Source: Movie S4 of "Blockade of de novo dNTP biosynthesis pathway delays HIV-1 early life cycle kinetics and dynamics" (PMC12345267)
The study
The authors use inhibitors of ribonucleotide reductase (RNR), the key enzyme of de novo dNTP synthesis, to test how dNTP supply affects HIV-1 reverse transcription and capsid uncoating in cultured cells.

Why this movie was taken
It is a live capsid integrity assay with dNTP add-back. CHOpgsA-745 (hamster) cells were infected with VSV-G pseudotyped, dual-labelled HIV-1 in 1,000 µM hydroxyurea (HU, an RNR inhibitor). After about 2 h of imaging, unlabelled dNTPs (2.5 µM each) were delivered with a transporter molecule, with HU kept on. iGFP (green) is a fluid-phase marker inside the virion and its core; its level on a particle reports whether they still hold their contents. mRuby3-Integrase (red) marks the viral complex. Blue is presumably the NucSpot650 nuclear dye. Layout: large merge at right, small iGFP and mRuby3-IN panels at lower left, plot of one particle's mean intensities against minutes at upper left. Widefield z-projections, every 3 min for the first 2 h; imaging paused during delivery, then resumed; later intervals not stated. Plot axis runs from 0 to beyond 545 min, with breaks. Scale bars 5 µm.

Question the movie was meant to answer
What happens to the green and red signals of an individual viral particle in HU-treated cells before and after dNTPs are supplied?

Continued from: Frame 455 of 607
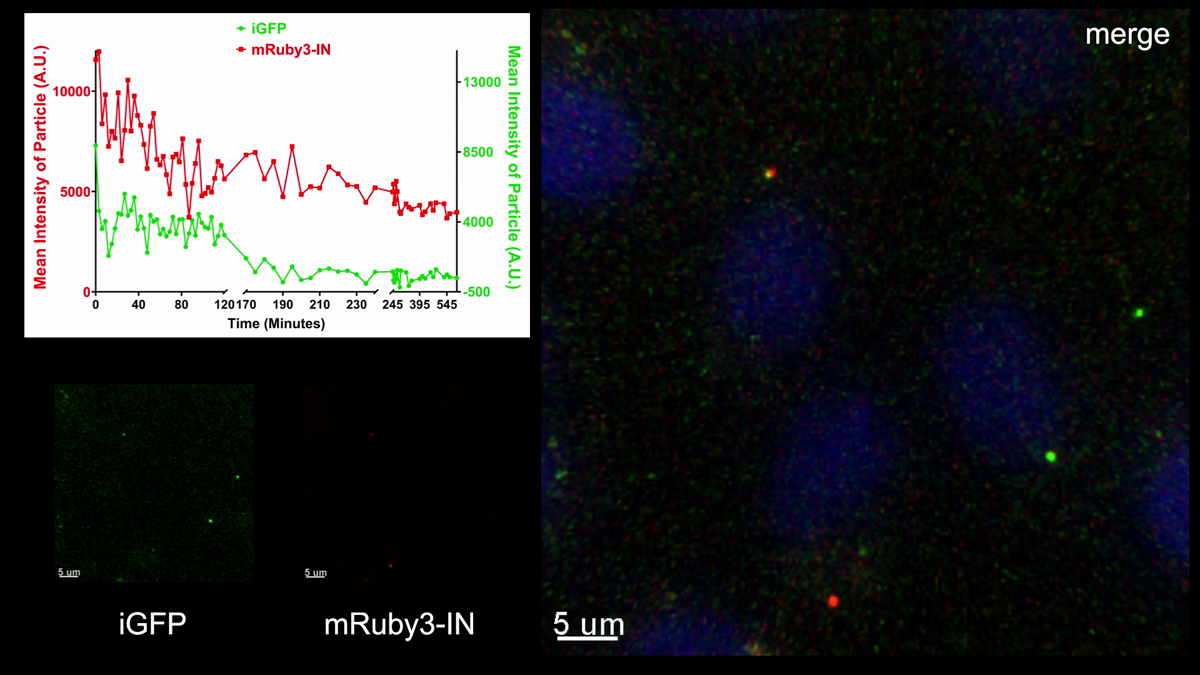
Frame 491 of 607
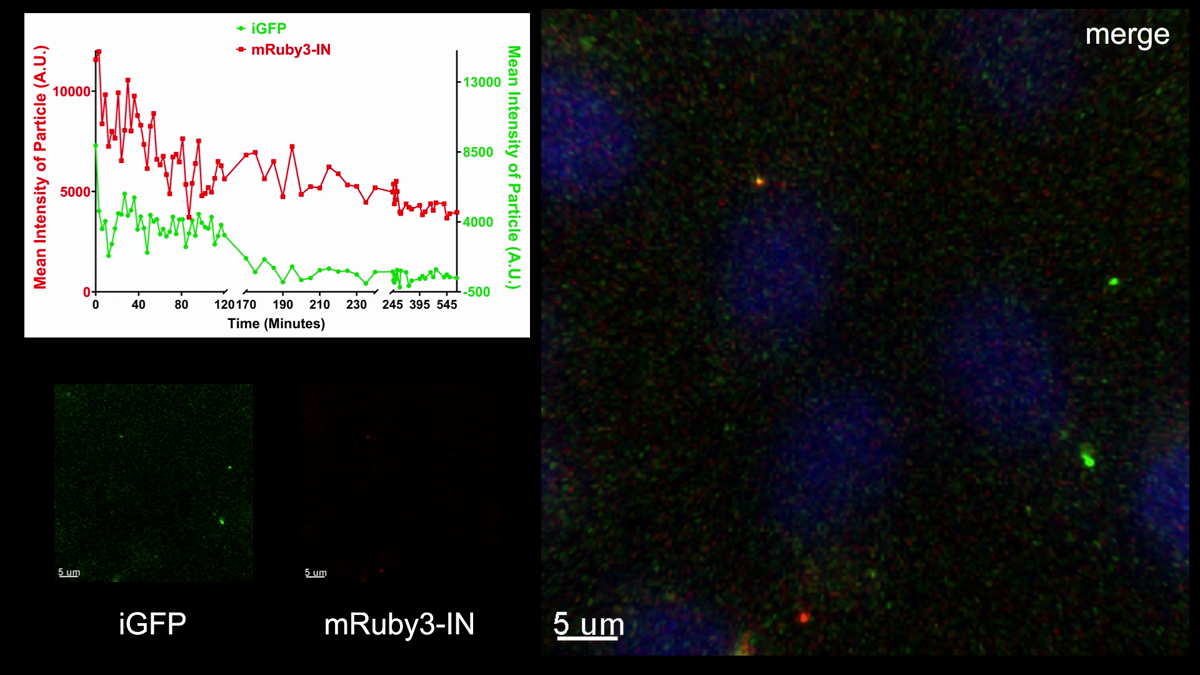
The fused core still shows no clear second release as the hydroxyurea-only phase ends. iGFP remains detectable and now overlaps mRuby3-IN closely, so the earlier offset was probably motion between exposures. At 120 min, the last time point before the pause, the plotted particle likewise keeps about 3000 units of iGFP, most of its plateau. The core first drifts about 2 µm farther from its nucleus, then returns about 3 µm in the last 3-min step, ending only about 1 µm from where it started. The nucleus advances slightly too, but most of the narrowing comes from the core's own reversal, another sign of bidirectional transport.

The probable unfused virion moves beyond the upper nucleus's far tip, mostly in one step, ending about 3 µm from its start. The nucleus barely moves, supporting endosomal transport. The virion's signal becomes elongated or doubled as it travels, from motion or perhaps a second particle in the same endosome. iGFP stays bright, arguing against fusion. The recently appeared iGFP-only particle and the mRuby3-IN-dominated complex also shift about 3 µm, so cytoplasmic or surface movement continues.

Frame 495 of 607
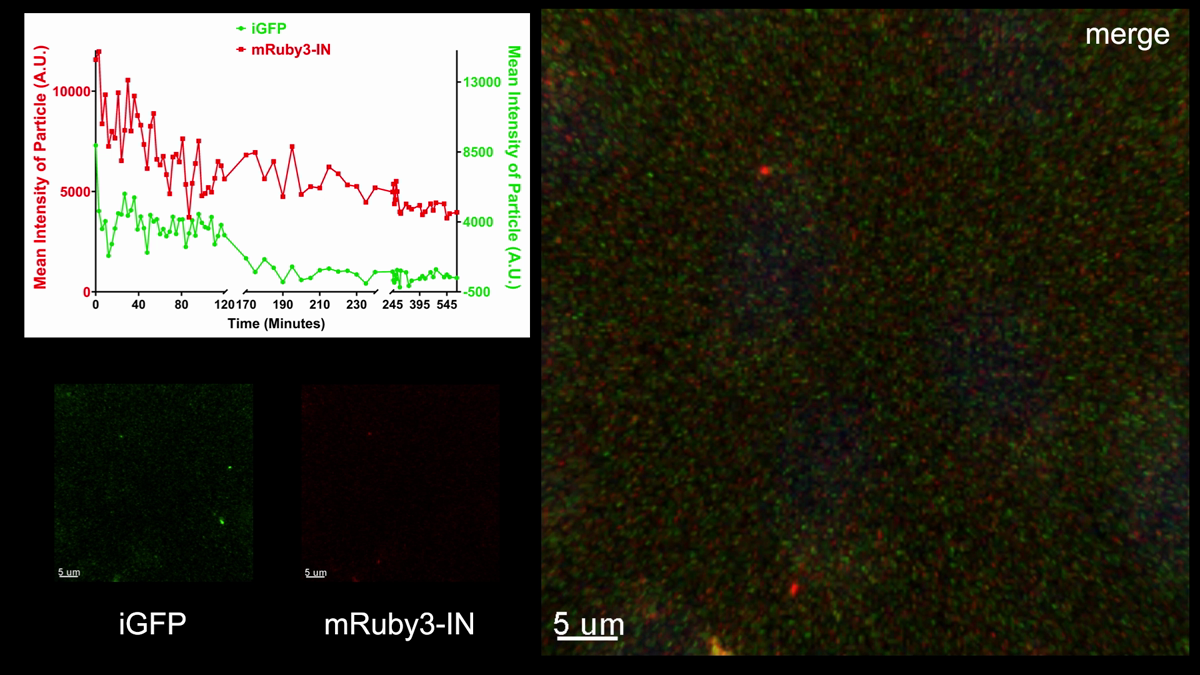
The tracked core has now lost its detectable iGFP while keeping a clear mRuby3-IN spot only about 1 µm away, the two-signal pattern expected when a capsid opens and its trapped fluid escapes while integrase stays with the viral complex. The abrupt change in background and the faded nuclear signal mark the pause for dNTP delivery: forty-one time points at 3-min spacing have filled 0 to 120 min, so this is the plot's 170-min point. Restored reverse transcription may have helped break the shell, but the breach fell somewhere in 50 unimaged minutes.

The plot still gives the particle about half its plateau iGFP here, although nothing stands out from the background in the merge; the raised background may inflate that value. Weaker detection is an unlikely cause of the loss: a core as bright as before would stand well above this noise, and a large iGFP- and mRuby3-IN-positive structure at the field edge is not dimmer. Both iGFP-only particles also vanish from the merge, however. They may have fused, moved away or been degraded. The iGFP panel still shows the previous time point, so it cannot settle this.

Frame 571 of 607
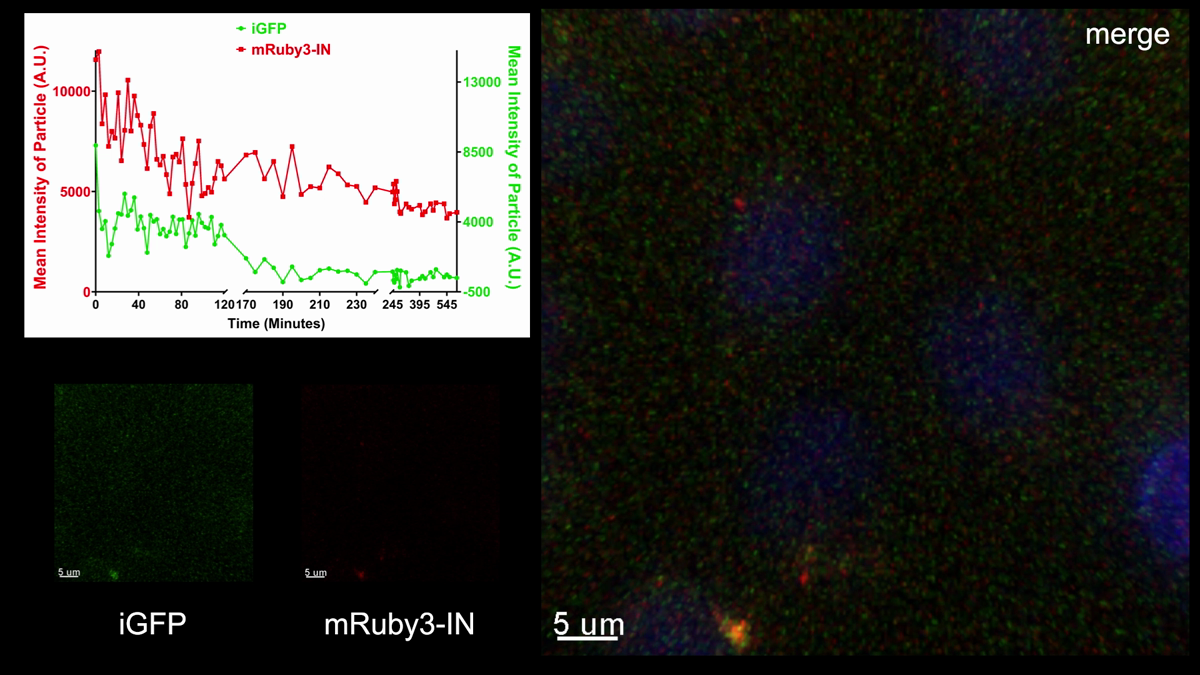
The tracked viral complex keeps its mRuby3-IN and regains no clear iGFP after dNTP delivery, which supports lasting loss of core integrity rather than a brief focus dip. The iGFP panel has now updated and shows nothing at the complex. A large structure near the lowest nucleus still carries iGFP and mRuby3-IN, so detection has not failed outright, though weak iGFP could be missed. This fits dNTPs restoring reverse transcription and helping rupture the shell, but one particle without a hydroxyurea-only comparison cannot prove cause.

The complex returns about 3 µm to the nuclear border in several steps of about 1 µm. Its mRuby3-IN rises and falls in step with the plot's 5-min points from 170 to 200 min: dim near 190, bright near 195, dim again at the end. That reversal points to focus or depth more than bleaching or integrase loss. The slow approach could be microtubule transport or drift with the nucleus; docking remains unproven.

Nuclear dye signal returns gradually, perhaps through restaining or refocusing. One nucleus at the edge of the field brightens over about 15 min, more than its neighbours, from chromatin condensation or movement into focus. The iGFP-only particles stay absent, their fate unknown.

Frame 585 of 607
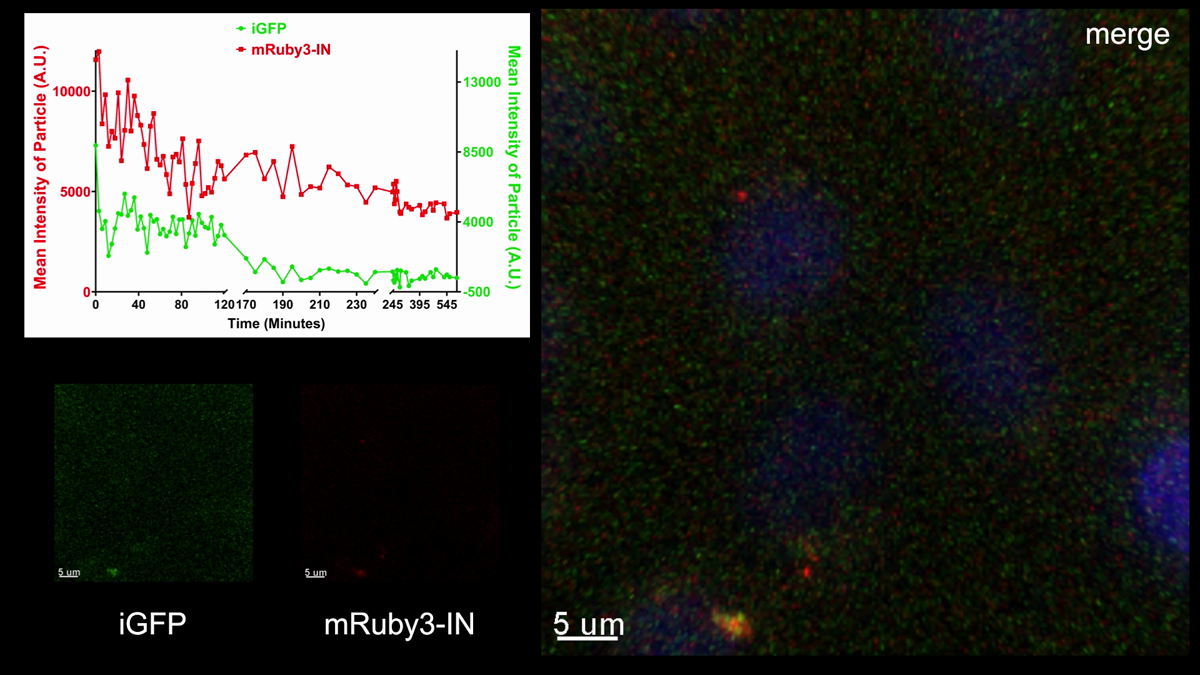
The tracked viral complex stays at the border of its nucleus without visible iGFP, so the loss of its trapped contents still looks lasting. Its mRuby3-IN spot becomes slightly clearer and more compact, while the iGFP panel shows nothing there, in keeping with focus or motion, not integrase loss, behind the fluctuations in mRuby3-IN. The plot agrees: late mRuby3-IN is lower but still present, with iGFP near baseline.

The complex shifts less than 1 µm in this one new time point, probably 5 min after the last (about 205 min). It may be resting or tethered near the nucleus, though two positions cannot exclude an unseen excursion, and docking is still unproven.

The mRuby3-IN complex below the lower nucleus also barely moves. The large dual-labelled structure becomes flatter but keeps about the same total iGFP and mRuby3-IN, so it has changed shape or orientation without losing contents. Clustered virions or a late endosome could do this, and it reports nothing about uncoating.

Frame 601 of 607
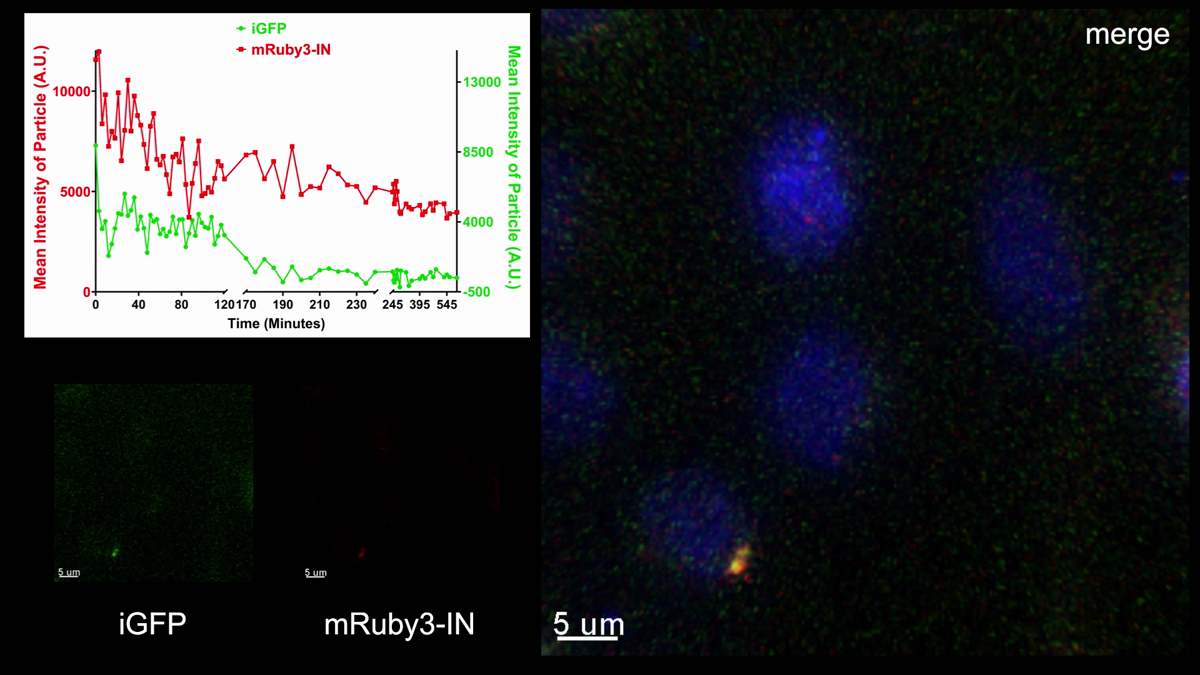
The tracked viral complex has probably travelled around its nucleus and now overlaps its interior, still without visible iGFP. An mRuby3-IN spot first appears at the opposite, lower border of that nucleus, roughly 10 µm from its last position even after allowing for nuclear movement, then as a fainter spot inside the nuclear outline. Nuclear import would fit, but so would passage above or below the nucleus. The two new time points are probably much farther apart than 5 min, because the field changes far more than before, so the spot's identity is inferred.

That nucleus has become compact and two to three times brighter than its neighbours, with patchy chromatin, and a haze across it in the integrase channel makes the spot harder to judge. Better focus alone should have brightened all the nuclei alike, so its chromatin is probably condensing or the cell is rounding up, perhaps under prolonged stress.

In the last step the nuclei all shift about 5–7 µm in much the same direction, so field drift or shared migration, not the lowest cell alone, brings that nucleus and its dual-labelled structure farther into view. The structure becomes compact again with little change in total iGFP, so iGFP can still be detected. The complex below the lower nucleus is no longer clear, though a faint spot overlapping that nucleus could be it.

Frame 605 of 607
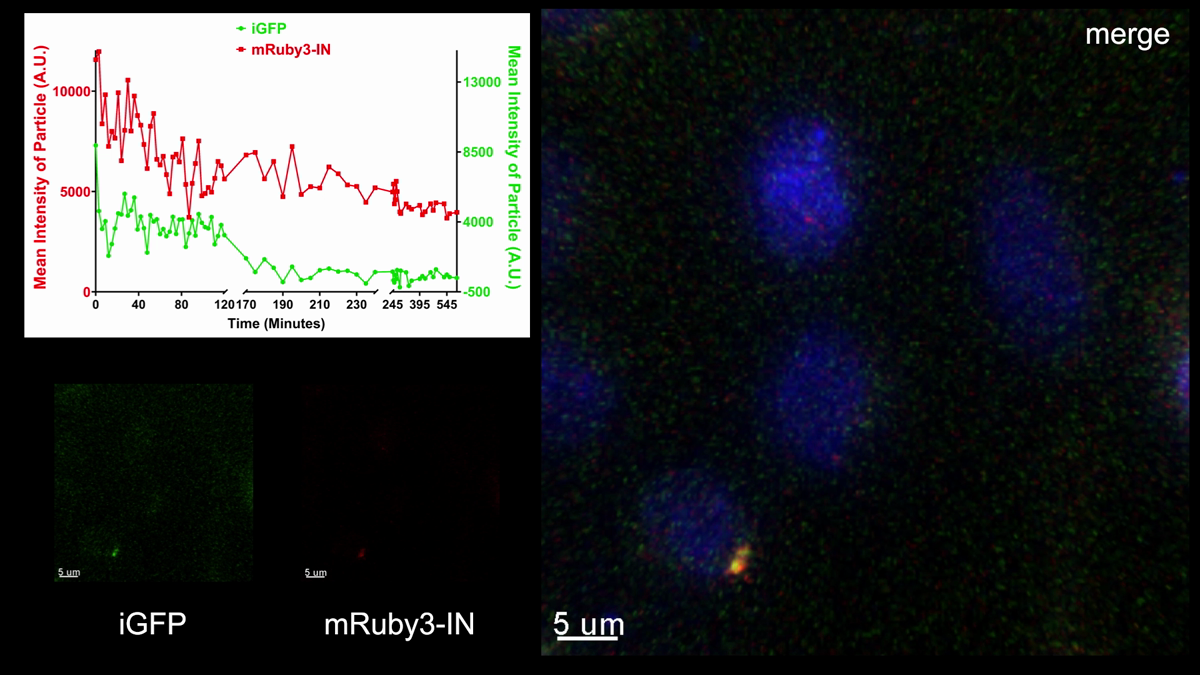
The viral complexes and host cells show no detectable change. The nuclei, the large dual-labelled structure and even the background grain all match, so this is almost certainly the last time point held on screen. The faint mRuby3-IN spots overlapping the upper nucleus and the lower part of the nucleus beneath it therefore persist only as repeats of one exposure. That neither confirms which is the tracked complex nor shows that either has entered a nucleus.

The tracked core's outcome stands as before: it kept part of its iGFP through the presumed hydroxyurea-only phase, lost it across the unimaged dNTP delivery, and shows no visible recovery. In the plot, iGFP stays near baseline to the end while mRuby3-IN declines but remains well above zero. This fits lasting capsid opening, probably once dNTPs let reverse transcription resume, although this single particle cannot prove that cause.

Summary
After VSV-G fusion, an HIV-1 core should keep only the iGFP sealed inside its capsid, while mRuby3-IN marks the complex. Hydroxyurea blocks RNR and should starve reverse transcription of dNTPs. In other work, growing viral DNA is thought to help open the capsid (PMC8466977). The tracked particle's signals rise and fall with the plot point by point, so it is almost certainly the plotted one. It loses about half its iGFP within the first 3 min while mRuby3-IN holds, consistent with fusion. iGFP dips near 12 min, recovers, then keeps a noisy plateau to 120 min while the core moves around and away from its nucleus. Across the unimaged delivery period (120–170 min), iGFP falls; it is near baseline by about 190 min and stays there beyond 545 min. mRuby3-IN declines gradually but persists, with no drop across the gap. The complex later returns to the nuclear border and may overlap the nucleus, though its late identity is inferred and that nucleus has by then become compact and bright. A probable unfused virion keeps bright iGFP until the pause.

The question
Partly. In hydroxyurea, the particle loses part of its iGFP early (0–3 min, frames 1–15), then keeps the remainder with mRuby3-IN to 120 min (frames 15–491), as a sealed core would. At the first time point after dNTP delivery, iGFP is gone and mRuby3-IN remains (frame 495), with no clear recovery (frames 495–585, about 170–205 min). This pattern fits lasting loss of core integrity, and the plot agrees. The breach itself went unimaged, and iGFP-only particles vanished at the same transition, though a large dual-labelled structure stayed bright, so failed detection is unlikely. The study's hydroxyurea-only movie shows a particle keeping iGFP to 120 min but stops there, so nothing here shows what the same wait without dNTPs would do. In other cells, blocking reverse transcription delayed capsid breach by about 2.5 h without abolishing it (PMC10832047). One particle cannot show that dNTPs caused the loss or that reverse transcription resumed.

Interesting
1. The core may have opened outside the nucleus. It lay about 2–3 µm beyond the nuclear border before and after the pause (frames 491–495), whereas intact cores entered nuclei before opening in another cell system (PMC10832047). Confidence is low to moderate, since 50 min is long enough for an unseen excursion. Test: image through delivery in 3D with a nuclear-envelope marker, with and without a reverse transcriptase inhibitor.

2. The sealed core repeatedly reached and left its nucleus (frames 89–491), with single 3-min steps of up to 5–6 µm. This could mean that motors pull both ways and that nuclear contact without docking is reversible; HIV-1 capsids can bind dynein directly (PMC12175901). Confidence is high for movement relative to the nucleus, lower for motors. Test: faster imaging with labelled microtubules, then nocodazole or depletion of dynein or kinesin-1.

3. A large structure carrying iGFP and mRuby3-IN stayed beside a nucleus and moved with it late on (frames 571–605), changing shape without clear loss of iGFP. It could be virions held in a late endosome, failing to fuse. Confidence is low, since autofluorescence or a surface aggregate would look similar. Test: co-label Rab7 or LAMP1, image uninfected cells, and compare virions lacking VSV-G.

